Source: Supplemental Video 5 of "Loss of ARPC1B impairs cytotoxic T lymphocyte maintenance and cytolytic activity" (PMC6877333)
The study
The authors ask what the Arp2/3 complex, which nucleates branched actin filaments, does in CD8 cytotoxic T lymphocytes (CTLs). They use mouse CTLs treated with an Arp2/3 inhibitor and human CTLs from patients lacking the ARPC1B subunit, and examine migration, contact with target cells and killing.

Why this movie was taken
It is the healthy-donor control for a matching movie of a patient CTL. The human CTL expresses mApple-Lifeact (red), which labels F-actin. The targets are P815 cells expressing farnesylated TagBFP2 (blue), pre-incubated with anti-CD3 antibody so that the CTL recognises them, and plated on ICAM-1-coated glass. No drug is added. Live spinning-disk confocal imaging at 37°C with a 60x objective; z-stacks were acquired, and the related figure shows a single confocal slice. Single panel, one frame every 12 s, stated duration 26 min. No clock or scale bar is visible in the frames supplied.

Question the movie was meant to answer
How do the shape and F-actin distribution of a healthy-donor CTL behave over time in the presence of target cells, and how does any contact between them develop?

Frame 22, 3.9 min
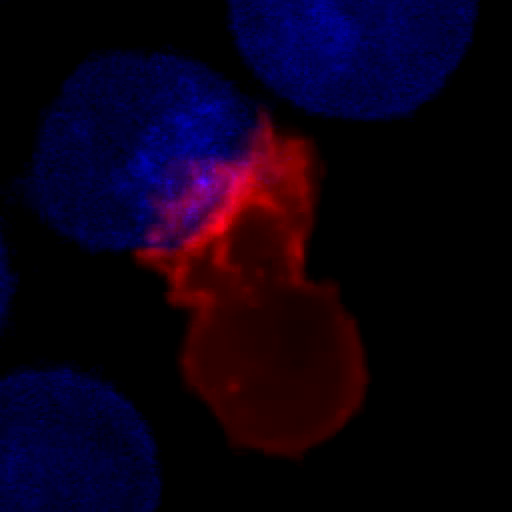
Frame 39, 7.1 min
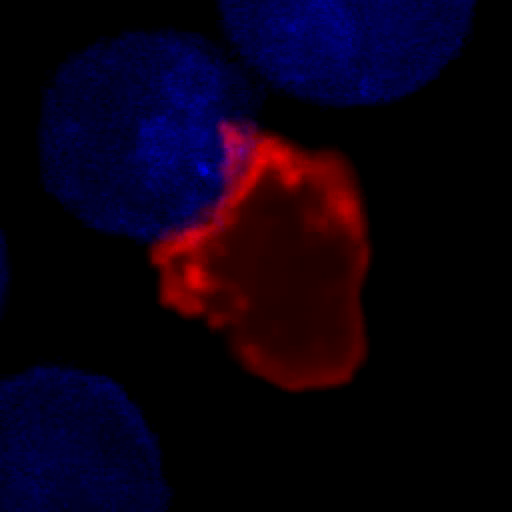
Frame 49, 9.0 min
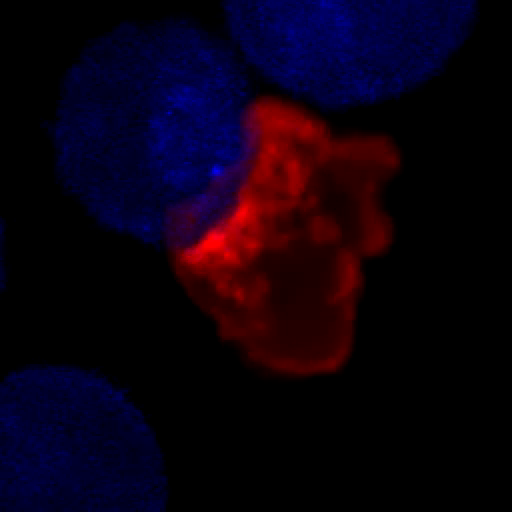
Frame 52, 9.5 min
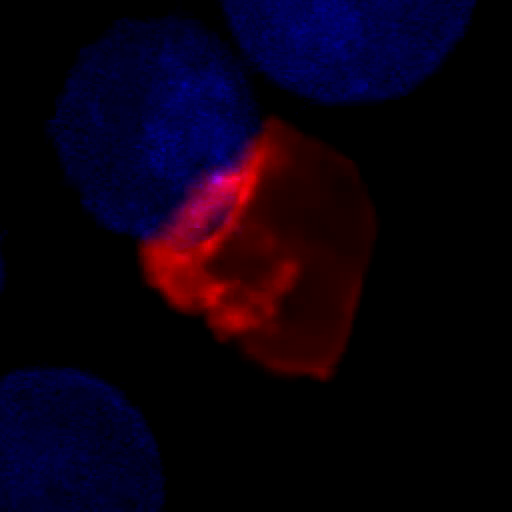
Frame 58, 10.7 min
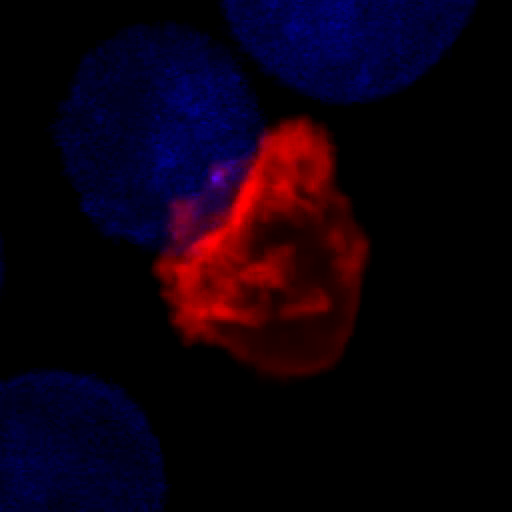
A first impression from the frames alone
Lamella-like actin sheets recur about every 1.7 min throughout a stable contact. Seen: Lifeact repeatedly covers part of the target and withdraws without loss of contact; the notes time eleven peaks from 3.9 to 20.2 min, with most intervals at 1.6-1.8 min. The background predicts neither repeated sheets nor a rhythm. Inference: an excitable actin circuit with a refractory period, perhaps paced by Rho GTPases or calcium, may probe the target repeatedly or renew receptor engagement. Peak times come from visual reading of one slice, and rocking of the CTL remains possible.

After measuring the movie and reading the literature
Killer T cell rhythmically laps its target
In one healthy-donor killer T cell (1 of 1 filmed), an actin-rich sheet spread over the attached target and withdrew about every 1.7-1.8 minutes for ten cycles, a rhythm not seen in the three other contact movies of the paper, where the test was weak.

What is missing comes first: no z-stack, no second healthy-donor cell and no signalling reporter is available, so mechanism and generality are untested. The rhythm was significant in 1 of 1 healthy-donor human CTL and in 0 of 3 other contact movies.

In that one cell the observation is sound. The CTL stays attached to a P815 target while an actin-rich sheet spreads over the target edge and withdraws. I outlined the target in every frame and measured Lifeact inside it. Eleven peaks lie between frames 22 and 110; nine of ten intervals are 8-10 frames. The dominant period is 9.14 frames, 1.7 min on the supplied clock or 1.83 min at 12 s per frame, and 0 of 3,000 noise surrogates gave so strong a peak. All sixteen mask and threshold settings agree on the period, although seven miss the weak second peak. The rhythm fades after frame 110 while contact continues.

Neighbouring targets and the engaged target do not oscillate, so stage or focus motion is not the cause. The sheet advances from base to tip, and the rear of the CTL stays still, which speaks against rigid rocking. CTL-body red falls as overlap rises (r = -0.84), though part of this follows from how the regions are defined. Some measurements leave room for tilt or movement out of the slice: the CTL centroid sways sideways, its body area varies by 2.4%, and total red dips by 1.9%.

The first reader's excitable circuit is a fair inference, no more. Refractoriness, GTPase or calcium pacing and target probing are untested. The calcium rhythm found in the literature, about 28 s, does not match; B-cell synapse contractions at 170 s are nearer.

The other movies do not help. CK689 shows two sheet episodes about 150-190 s apart; CK666 contact is short; the ARPC1B-deficient movie segments poorly. They neither confirm nor exclude the rhythm, and say nothing firm about Arp2/3.

The paper reports extensive ruffles, accumulation and depletion, without a rhythm in the passages searched. Figure 5C shows five stills, which by eye include a trough and the largest peak. I could not show that central depletion depends on phase. The nearest opened paper describes rim projections and rearward flow in CTLs on targets. What is left as new is the roughly 110 s timing, in one cell; nine searches found no such report.

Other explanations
Rocking or tilting of the CTL, or a sheet swinging through the optical slice: 0.18. For: single slice; centroid sway across the axis (7.6 px, band p 0.02), body area varies 2.4% (p 0.004), total red dips 1.9% (p 0.035). Against: rear edge and CTL-target distance do not cycle; base-to-tip growth. Only z-data can decide.
Chance regularity of irregular ruffling: 0.07. Against: surrogates. For: n = 1, post-hoc choice, first interval off-beat, loss after frame 110.
Stage or focus oscillation: below 0.03; neighbouring targets flat.
Target-driven motion: about 0.02; target area and position flat.
Within the best explanation, pacemakers cannot be separated: myosin II pulses (170 s in B cells) and Cdc42/Arp2/3 feedback are possible; the one calcium rhythm found for conjugated T cells (0.036 Hz, about 28 s) does not match, which argues against, but does not exclude, calcium.

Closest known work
Nearest: PMC4448150 (opened, passages), same laboratory: mouse CTLs on targets relocate lamellipodial actin to the synapse rim, with rim projections and persistent rearward flow (0.31 um/s). Left as new: the timing, i.e. a ~110 s extension-withdrawal cycle of the rim sheet, in one human CTL.
PMC6599028 (opened, passages): B-cell synapse contractions pulse every 170 +/- 10 s; nearest timescale, different cell and readout.
PMC12936205 (opened, passages): outward actin waves in CD8 T-cell synapses on flat bilayers, about 0.05 um/s; no target cell.
PMC7084896 (opened, passages): membrane-potential (0.075/s) and calcium (0.036 Hz) oscillations in T cells with APCs; several-fold faster.
PMC11378572 (opened, passages): oscillating Cdc42/formin/Arp2/3 cortical waves in mast cells.
PMC5835143 (opened, passages): dynamic actin clearances at NK synapses; no rhythm in passages read.
PMC5902610 and PMC3914813 (abstract openings only): recurrent dorsal ruffles as an excitable system; transient lamellipodia that repeatedly appear and retract.

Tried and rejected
Stage/focus oscillation (neighbours flat). Threshold, mask or bleaching artefact (16 of 16 settings, ratio and fixed mask agree). Rhythm throughout the whole contact (lost after frame 110). Central depletion as purely a phase effect: the centre/rim ratio overlaps between peaks (0.77-1.43) and troughs (0.66-1.83), so not supported. Same rhythm in CK689, CK666 or ARPC1B-deficient contacts (0 of 3) or in a migrating CTL (broad 166-176 s). Arp2/3 dependence: not claimable from these movies. One-to-one calcium pacing: published 28 s rhythm does not match.

